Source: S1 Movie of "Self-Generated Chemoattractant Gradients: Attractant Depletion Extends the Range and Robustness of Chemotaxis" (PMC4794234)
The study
The authors combine agent-based computer simulations with live-cell assays to ask how breakdown of a chemoattractant by the cells themselves affects the attractant around them and the way they migrate. Dictyostelium cells sense folate and can also degrade it with secreted and cell-surface folate deaminase.

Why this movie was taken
It is the basic example of the under-agarose assay, cited together with Fig 1A. AX3 Dictyostelium discoideum cells (those of Fig 1 were grown on bacteria) were put into a small well cut in a 0.4% agarose sheet that initially contained 20 µM folate throughout, with no imposed gradient. Single panel, label-free greyscale transmitted light, 10x objective; there are no fluorescent markers, and folate is not visible. The well is presumably at or just beyond the left edge, where cells are crowded in the first frame; no label confirms this. Straight seams in the background suggest a tiled image. No clock or scale bar is seen in the supplied frames; frame interval and total duration are not given for this movie. Many frames appear to be duplicates.

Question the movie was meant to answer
How do cells placed in a well behave over time when the surrounding agarose starts with uniform folate?

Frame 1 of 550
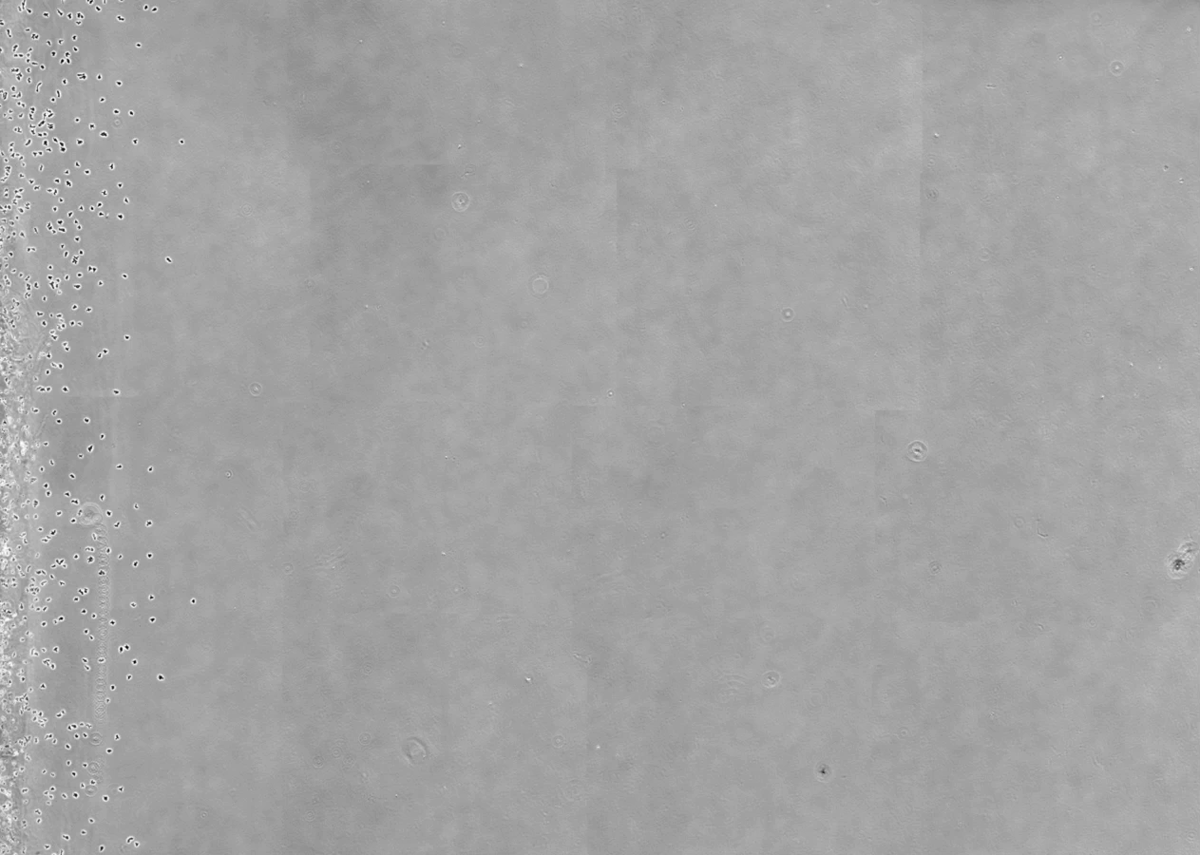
These are vegetative Dictyostelium amoebae, solitary hunters that find bacteria by the folate they release. A G-protein-coupled receptor on the cell surface (fAR1, known from other work) reads folate, and the cell extends actin-driven protrusions toward the side where more receptors are occupied. The same cells destroy the signal: secreted and surface-bound deaminase convert folate into a form that attracts them poorly. The agarose starts with folate everywhere at one concentration, so it offers no direction. The experiment asks whether a crowd, by eating away the folate around itself, can create a gradient that points outward into untouched gel.

At this point the population is still concentrated at its source. Cells are packed and overlapping along what is presumably the well edge, and individual amoebae, some compact and others angular or elongated, have already squeezed beneath the agarose. Their density falls with distance, a few lone cells lie ahead, and the gel beyond is unoccupied. This sparse fringe has no sharp front, and random spreading from a crowded well could explain it as well as early chemotaxis could. Folate breakdown has probably begun where cells are densest, but folate is invisible here, and one frame cannot show direction of travel.

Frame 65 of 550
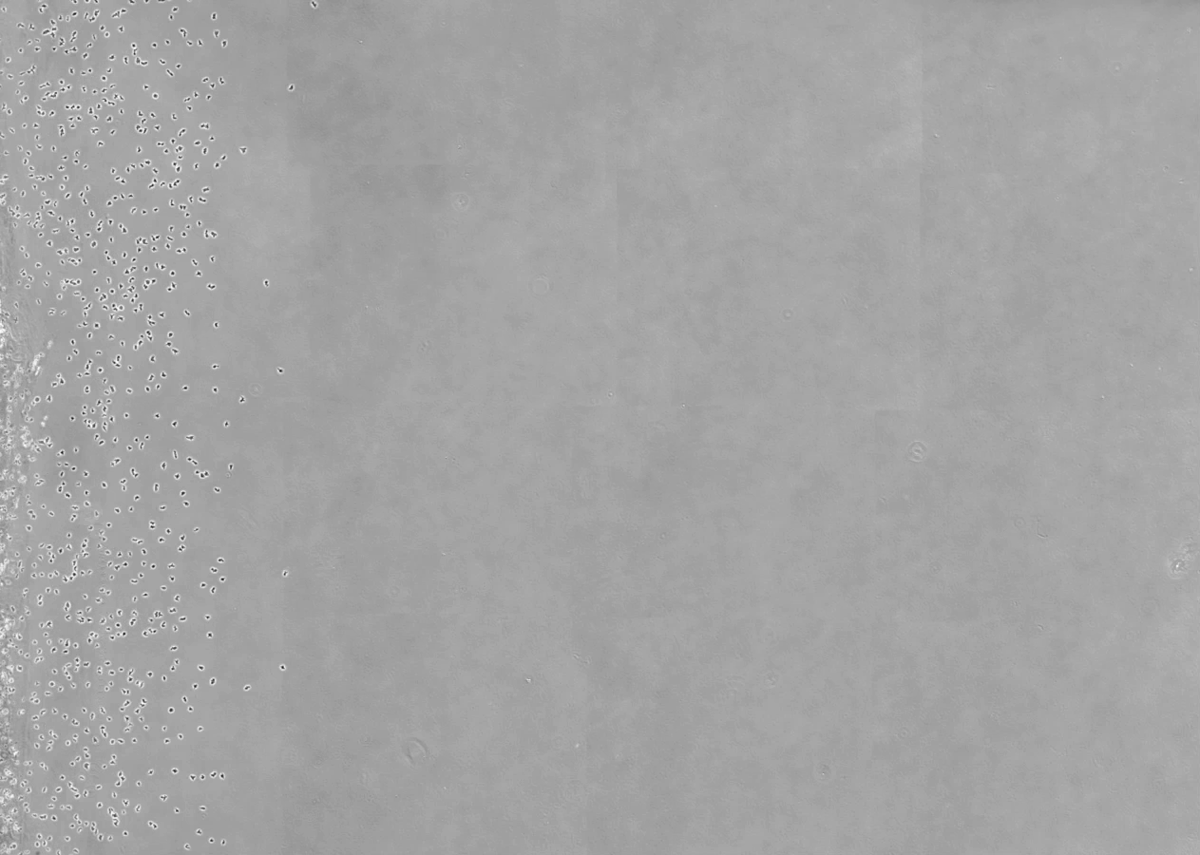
The amoebae are leaving the crowded well and moving outward together beneath the agarose. About nine in ten of the cells near the margin make net outward progress, and the margin gains speed during the interval instead of slowing. Over half again as many cells now occupy the gel, while the packed layer at the well edge has thinned along part of its length. The extra cells therefore come largely from emigration, though some division cannot be excluded.

The distribution has also changed: instead of a fringe that thins with distance, cells now form a broad band that stays well populated almost to its outer limit, with only a few individuals ahead. Purely random spreading should leave a gradual tail and a front that slows, so outward bias is well supported, although this does not show what guides it. Probably the crowd's deaminase has depleted folate in and near the well, so cells near the margin sense more folate ahead than behind. The starting 20 µM lies far above the receptor's affinity of about 12 nM (PMC7066204), so receptors were probably saturated at first, and the gain in speed may mark folate falling into a range the cells can read. The lone leaders hold an outward heading less consistently than the cells behind them, as expected where folate is still nearly uniform.

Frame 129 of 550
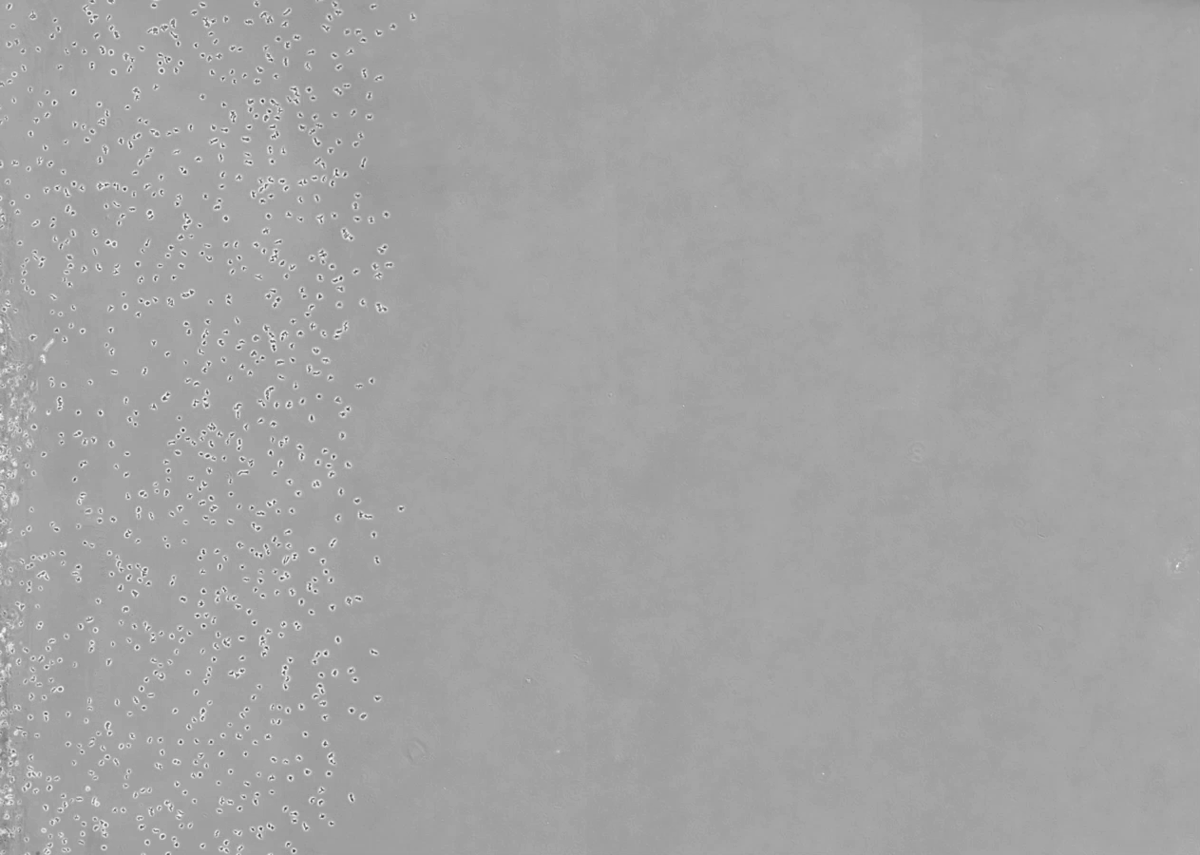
The amoebae are now travelling outward as a wave. The margin moves faster than in the previous interval, nearly every cell in the outer rows is heading outward, and a density peak now lies a short way behind the margin, set apart from the crowd still at the well edge by sparser gel. Random spreading should leave a single decline from the source and a slowing front, so this second peak and the rising pace strengthen the case for directed migration. A gradient that steepens as the crowd clears more folate could produce both.

The main body has also closed much of the gap to the scattered leaders. That fits the idea that cells too far ahead sit in almost uniform folate and lose direction, while those at the margin probably keep a steep local gradient by degrading folate as they move, with undegraded folate always in front. Cells further back still move mostly outward, but only about half as fast as the margin, so they are being left behind; the gradient they sense, in gel their predecessors have probably depleted, is likely shallower. A repellent secreted by the crowd could also drive outward movement, and this movie alone cannot exclude it.

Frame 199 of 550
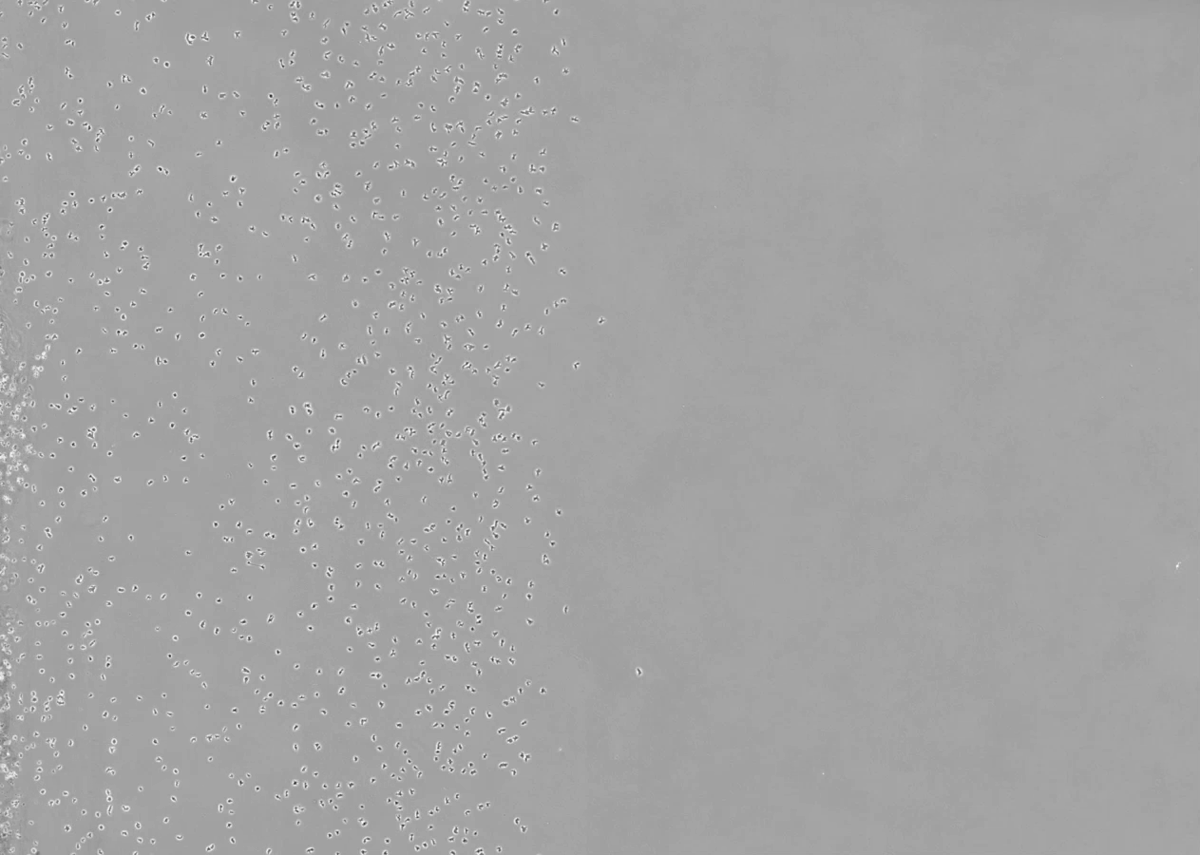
The amoebae continue outward as a coherent wave that is now separating from the cells left behind. The margin has settled at a slightly faster, steady pace, the dense zone has moved with it, and the ground it occupied earlier has thinned into a sparser stretch between the wave and the still-crowded well edge. This is what a self-generated gradient should do: cells at the margin probably degrade folate as they reach it, so the steep part of the gradient travels with them. The leading rows keep the same spacing while the rows behind thin out, so the wave is narrowing from its rear. Cells up to twenty or so cell lengths behind the margin still head outward as faithfully as those in front, so the gradient probably reaches many cell rows deep. Stragglers farther back also still tend outward, but at less than half the wave's pace, so their guidance looks weakened rather than gone.

One amoeba has run outward about eight cell lengths ahead of the margin, well over one and a half times as fast as the wave itself. That qualifies my earlier suggestion that leaders lose direction: it may be following a shallow gradient spreading forward, or simply persisting on a random heading.

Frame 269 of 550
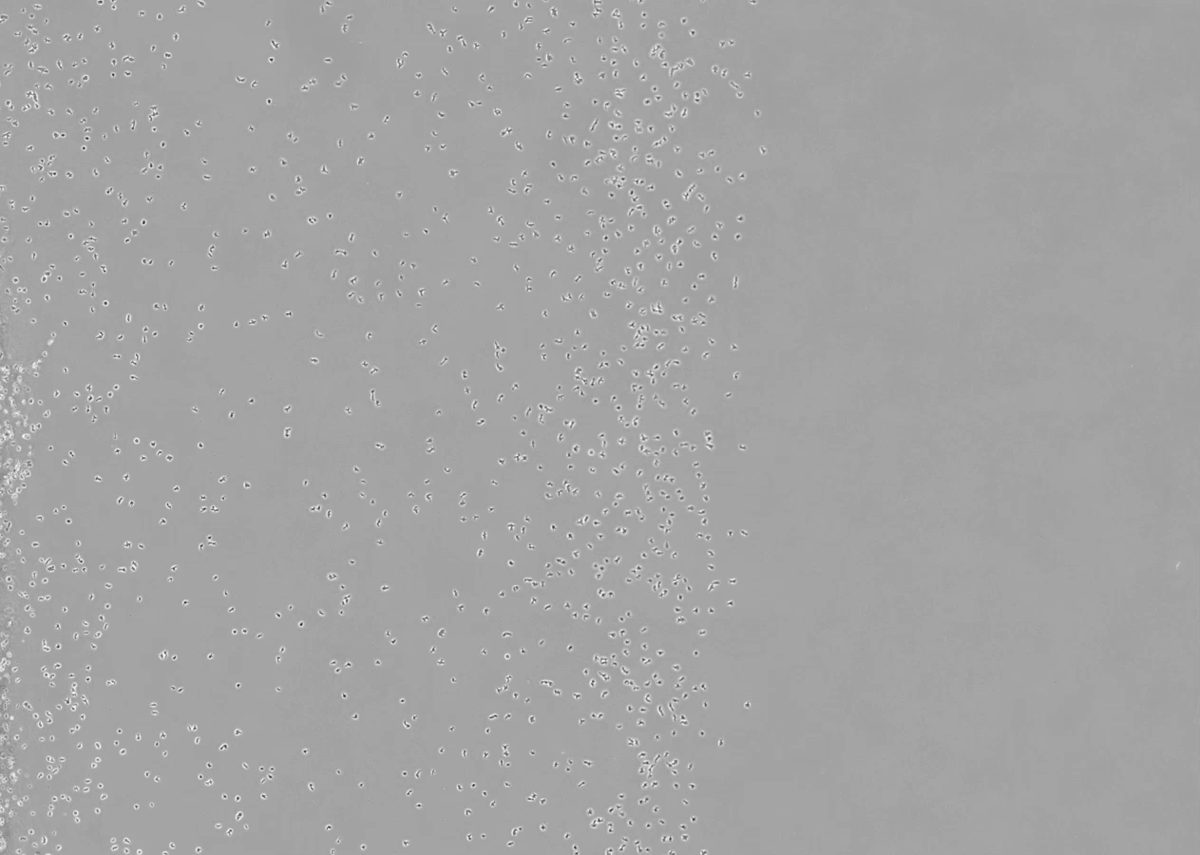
The amoebae in the wave now form a narrower group that keeps the same steady outward pace, leaving a wider, sparser stretch behind them. The leading rows have not packed closer; the trailing rows have emptied. A gradient the cells make themselves can trim a group in this way: cells a few rows back probably still sense folate rising toward the margin and keep up, while those falling further behind enter depleted gel and drop out. The stragglers do not gather into a second wave, and those near the well now move outward only a little more often than inward, as expected where little guidance remains. A repellent released by every cell would tend to spread the group, so its narrowing weakly counts against that alternative without excluding it.

The lone runner kept ahead at first, then stalled and turned back toward the wave. When the margin came within a few cell lengths it headed outward again, just in front of the others. This restores the earlier idea that cells far ahead meet nearly uniform folate and lose direction, and suggests that guidance returns close to the wave, though one cell is thin evidence.

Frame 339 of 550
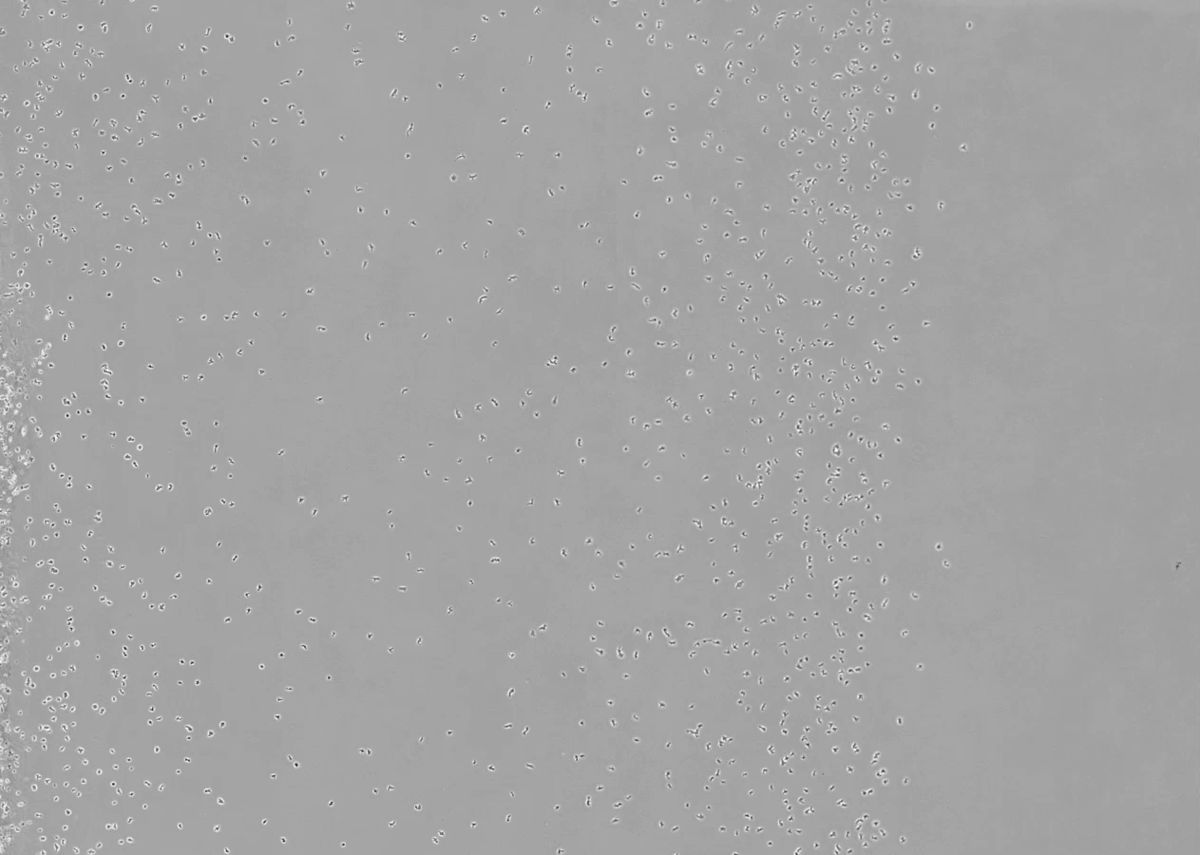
The amoebae have carried the wave further into fresh gel without losing speed, and the sparse stretch between them and the well-edge crowd has widened again. Here lies the advantage of a gradient made on the spot: a fixed gradient would flatten by diffusion, but cells that destroy folate where they stand probably renew the slope continually, so guidance should last as long as undegraded folate lies ahead.

The wave has also kept its shape: cells are spaced as closely behind the margin as before, and the thin shoulder trailing the peak is no longer or denser. Together with the unchanged pace, this looks like a steadily travelling wave in which degradation and migration have come into balance. Cells in the shoulder mostly still move outward, but at about two-thirds of the wave's speed, so they slip gradually backward, probably because the gradient there is shallower.

A few outriders stay only a short way ahead of the margin. They are not escaping in numbers, consistent with guidance being strongest near the wave. The cells left near the well still launch no second wave, and their movement is now only weakly biased outward.

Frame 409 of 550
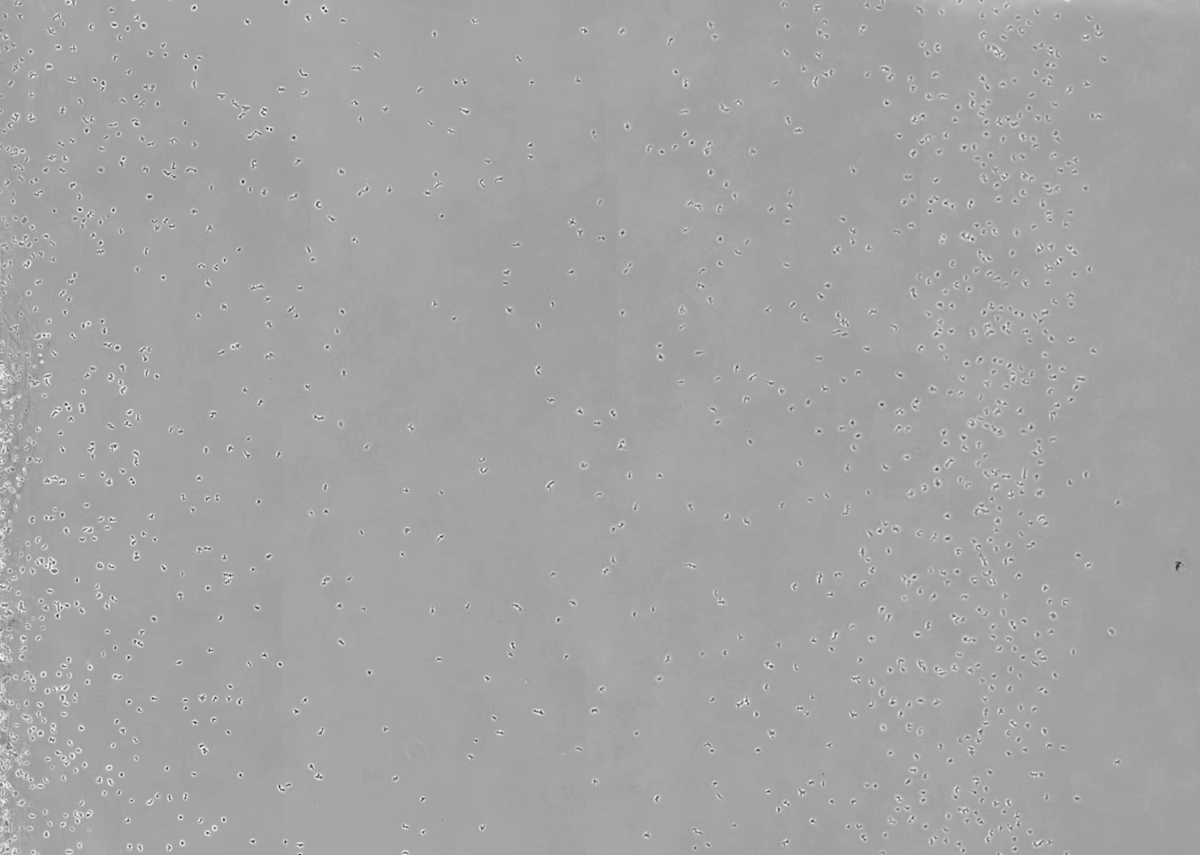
The amoebae keep travelling outward as one wave at the same pace and with the same spacing, although they are slowly shedding members. A trail of scattered cells occupies ground the dense zone recently left, linking the wave to the sparse gel behind it, and the leading group holds slightly fewer cells than at the start of the interval. Cells that lag probably fall into folate the front has already destroyed; the further back they are, the less consistently they head outward, and they do not catch up. That such losses cost the wave no speed suggests that the front still holds enough deaminase to clear the folate it meets.

The margin stays smooth along its length to about one cell length, with only a few outriders just ahead. A shared gradient could smooth it: cells that get ahead would meet flatter folate, while diffusion blends neighbouring zones of depletion. The whole line is slanted, however, one end leading the other by three or four cell lengths, and this slant has not shrunk since frame 129. Any levelling therefore acts only over short distances, and both ends simply travel at the same speed. Near the well, cells remain diffusely spread with no second front, as expected where guidance has gone.

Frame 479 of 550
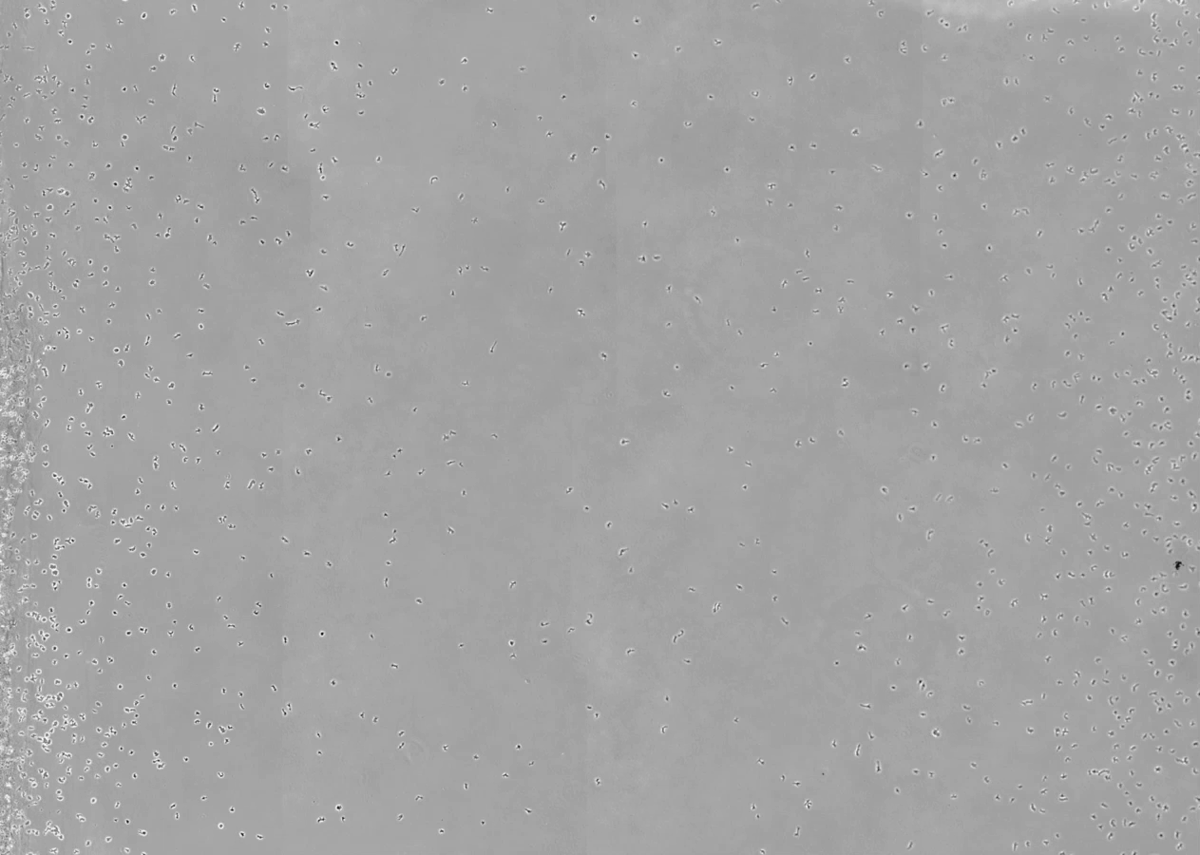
The amoebae have carried the wave to the far limit of the imaged gel, and its margin has now passed out of view. Until it left, it advanced at the same pace, and the dense zone behind it is still moving outward. Crossing this much gel without slowing is hard to explain by random spreading, whose advance should slow with distance. It fits cells that keep rebuilding their own folate gradient, although folate itself remains unseen. As far as its rear can be followed, the wave keeps its earlier density; it looks fainter mainly because image contrast has dropped, and neither its full width nor its eventual fate can be judged here.

The stragglers neither rejoin it nor regroup, and the middle gel stays sparsely occupied. These cells crawl almost as fast as those in the wave, but only about two in three make net outward progress, so they have lost direction rather than motility, probably because the folate around them is largely degraded. The cells near the well differ: they move about half as fast and almost as often inward as outward. Crowding, a nutritional state unlike the wave's, or the lack of stimulating folate could slow them. They have become somewhat more numerous, through division or continued emergence, but launch no second front.

